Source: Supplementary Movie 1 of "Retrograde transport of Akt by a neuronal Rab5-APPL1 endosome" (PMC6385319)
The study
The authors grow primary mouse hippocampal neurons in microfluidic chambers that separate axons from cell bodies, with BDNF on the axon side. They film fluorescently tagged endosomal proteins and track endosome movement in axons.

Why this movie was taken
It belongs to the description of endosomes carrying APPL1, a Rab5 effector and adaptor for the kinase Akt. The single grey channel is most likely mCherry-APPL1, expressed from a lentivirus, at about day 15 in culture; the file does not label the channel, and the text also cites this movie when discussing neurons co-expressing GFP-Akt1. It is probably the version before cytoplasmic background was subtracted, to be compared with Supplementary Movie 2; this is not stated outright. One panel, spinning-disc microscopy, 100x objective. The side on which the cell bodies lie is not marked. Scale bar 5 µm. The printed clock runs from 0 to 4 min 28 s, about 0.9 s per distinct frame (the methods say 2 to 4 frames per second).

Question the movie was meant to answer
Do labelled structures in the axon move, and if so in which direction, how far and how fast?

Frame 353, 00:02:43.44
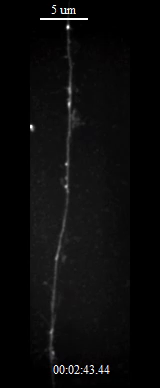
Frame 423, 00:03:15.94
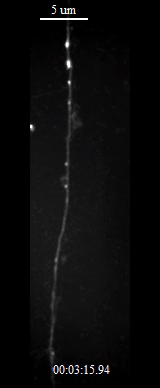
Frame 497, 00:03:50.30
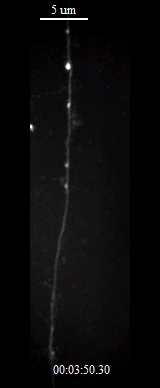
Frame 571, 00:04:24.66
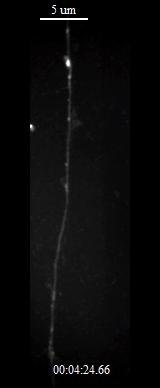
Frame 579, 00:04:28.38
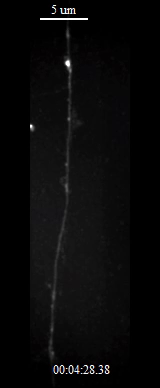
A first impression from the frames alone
The merged carrier swings out of the shaft axis where a lateral stub had been. Seen: from about 237 s the bright body becomes broad across the axon and sits to one side. At about 260 s its centre is a few tenths of a micrometre off the shaft midline, with a tail leading back to the shaft. This is the same level and side where a short APPL1-positive stub projected at about 107-176 s. By 264 s it is back on the shaft. Inference: the carrier may be pushed into a lateral protrusion, nascent branch or varicosity, or may bulge the membrane at the bend. The notes read this as a tug along the axon and do not mention sideways displacement.

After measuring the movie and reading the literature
A large axonal endosome sits beside the axon's midline
In one axon, one large merged endosome cluster stopped at a bend lay about a quarter to a third of a micrometre to one side of the axon's midline for over half a minute; a local bulge or kink of the thin axon could explain it, but no membrane label was filmed to test this.

The deciding test, a membrane label with z-stacks, cannot be run on these data, so the cause stays inferred. What is seen is one merged carrier in one axon (1 of 1 events). In this thin hippocampal axon a large APPL1-labelled carrier stops at a bend at about 3 min 17 s, is joined by a second, and the merged body moves back about 0.9 µm and then forward. Perpendicular to a midline from a low-percentile image, the centre lies 0.23 µm left as soon as the first body parks, 0.30-0.31 µm from about 232 s, 0.28 µm around 260 s and 0.27 µm at the end. The one earlier large carrier averaged 0.00-0.09 µm from the midline, and later carriers above the bend 0.14 µm. The edge speck and distant shaft are nearly still, and the background-subtracted version of the same recording repeats the path, so drift is excluded.

The first reader's timing fails. There is no peak at 260 s and no return to the midline at 264 s. The offset also exists 0.5-0.9 µm from the level of the earlier stub, which had faded by about frame 400-420. The carrier shares the stub's level for only about 6 s, and its offset from the midline is not larger then. A faint trace remains after it leaves but fades: brief docking is possible, not shown.

The simplest reading is mechanical: the shaft image is diffraction-limited (about 0.27 µm wide), the carrier image clearly wider, so a local bulge or kink is plausible. Three results speak against too firm a version. The earlier large carrier was hardly displaced. Corner-cutting across the bow leaves 0.11-0.27 µm unexplained, most at the stub's level (coordinates). And bulge and kink cannot be separated: in frames 545-564 no separate shaft line is found beside the carrier although injected lines are recovered; elsewhere saturation spoils the test.

The source text read, Figs 3 and 4 and the supplement PDF analyse movement along axons and do not report sideways position; Supp. Fig. 1 was not available. That axon diameter follows organelle distribution is known (PMC6131297), and branch sites gather organelles (PMC8916118). What is left is one live example of an expected kind. The protrusion-docking reading is kept at about one in eight. Nothing here extends to other carriers or axons.

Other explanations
1) Carrier drawn into the base of the former lateral stub or a nascent branch (about 18%). For: same side; in frames 552-566 it reaches the stub row and tilts toward it; distance from the straight chord is largest there; faint signal lingers for some seconds. Against: the stub had faded by about frame 400-420; the offset from the midline arose elsewhere and was no larger at the stub row (0.28 against 0.31 µm); the centre never passed x ~65.8, short of the tip at x 62.
2) Pre-existing varicosity or presynaptic swelling at the bend (about 12%). For: carriers stop here. Against: no clear widening earlier (sigma 1.1-1.6 px at y 60-68, including a small right-hand spur).
3) Second, unresolved neurite alongside (about 6%). For: fine processes are present. Against: it arrived along this shaft.
4) Drift, saturation or compression bias (about 4%). Against: speck and distant shaft still, control carrier near zero, twin movie agrees.

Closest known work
Nearest opened: PMC6131297 (opened in part), review: axon diameter fluctuates with the distribution of organelles, especially in unmyelinated axons (citing Greenberg 1990). Same: local shape of a thin axon follows organelles. Left as new: one live example of a one-sided APPL1-carrier offset at a bend; no new principle.
PMC8916118 (opened in part), cryo-electron tomography: branch sites concentrate organelles, filopodia at premature branches. Differs: fixed samples, not APPL1, no sideways carrier.
PMC6245579 (abstract only): cargo opposed near the wall in small-calibre axons; review and theory.
PMC7105375, PMC5660205 (abstracts only): actomyosin control of axon diameter; no cargo in the abstracts.
PMC6385319 (source, opened in part): same data; not reported in the parts read. A 2020 paper on radial contractility and large retrograde cargo is remembered but was not retrieved: a lead, not a test.

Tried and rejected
A first axis (median of frames 190-375) was pulled sideways by the stub at y 56 and overstated offsets (up to 3.7 px); replaced by a smoothed low-percentile axis. A 2-D fit seemed to show the shaft still in place beside the carrier, but rows above and below drove it; the row-only fit found no such line in merged blocks from frame 505 on, though it did find one for the parked first body (70) and weakly for frames 488-498 (24). The injection test is usable only in frames 545-564. Pure corner-cutting rejected as a full explanation (chord misfit 0.11-0.27 µm). Drift and display artefact rejected. Fission of label at the stub base considered: the signal faded over several seconds, and blur or stretching is not excluded.

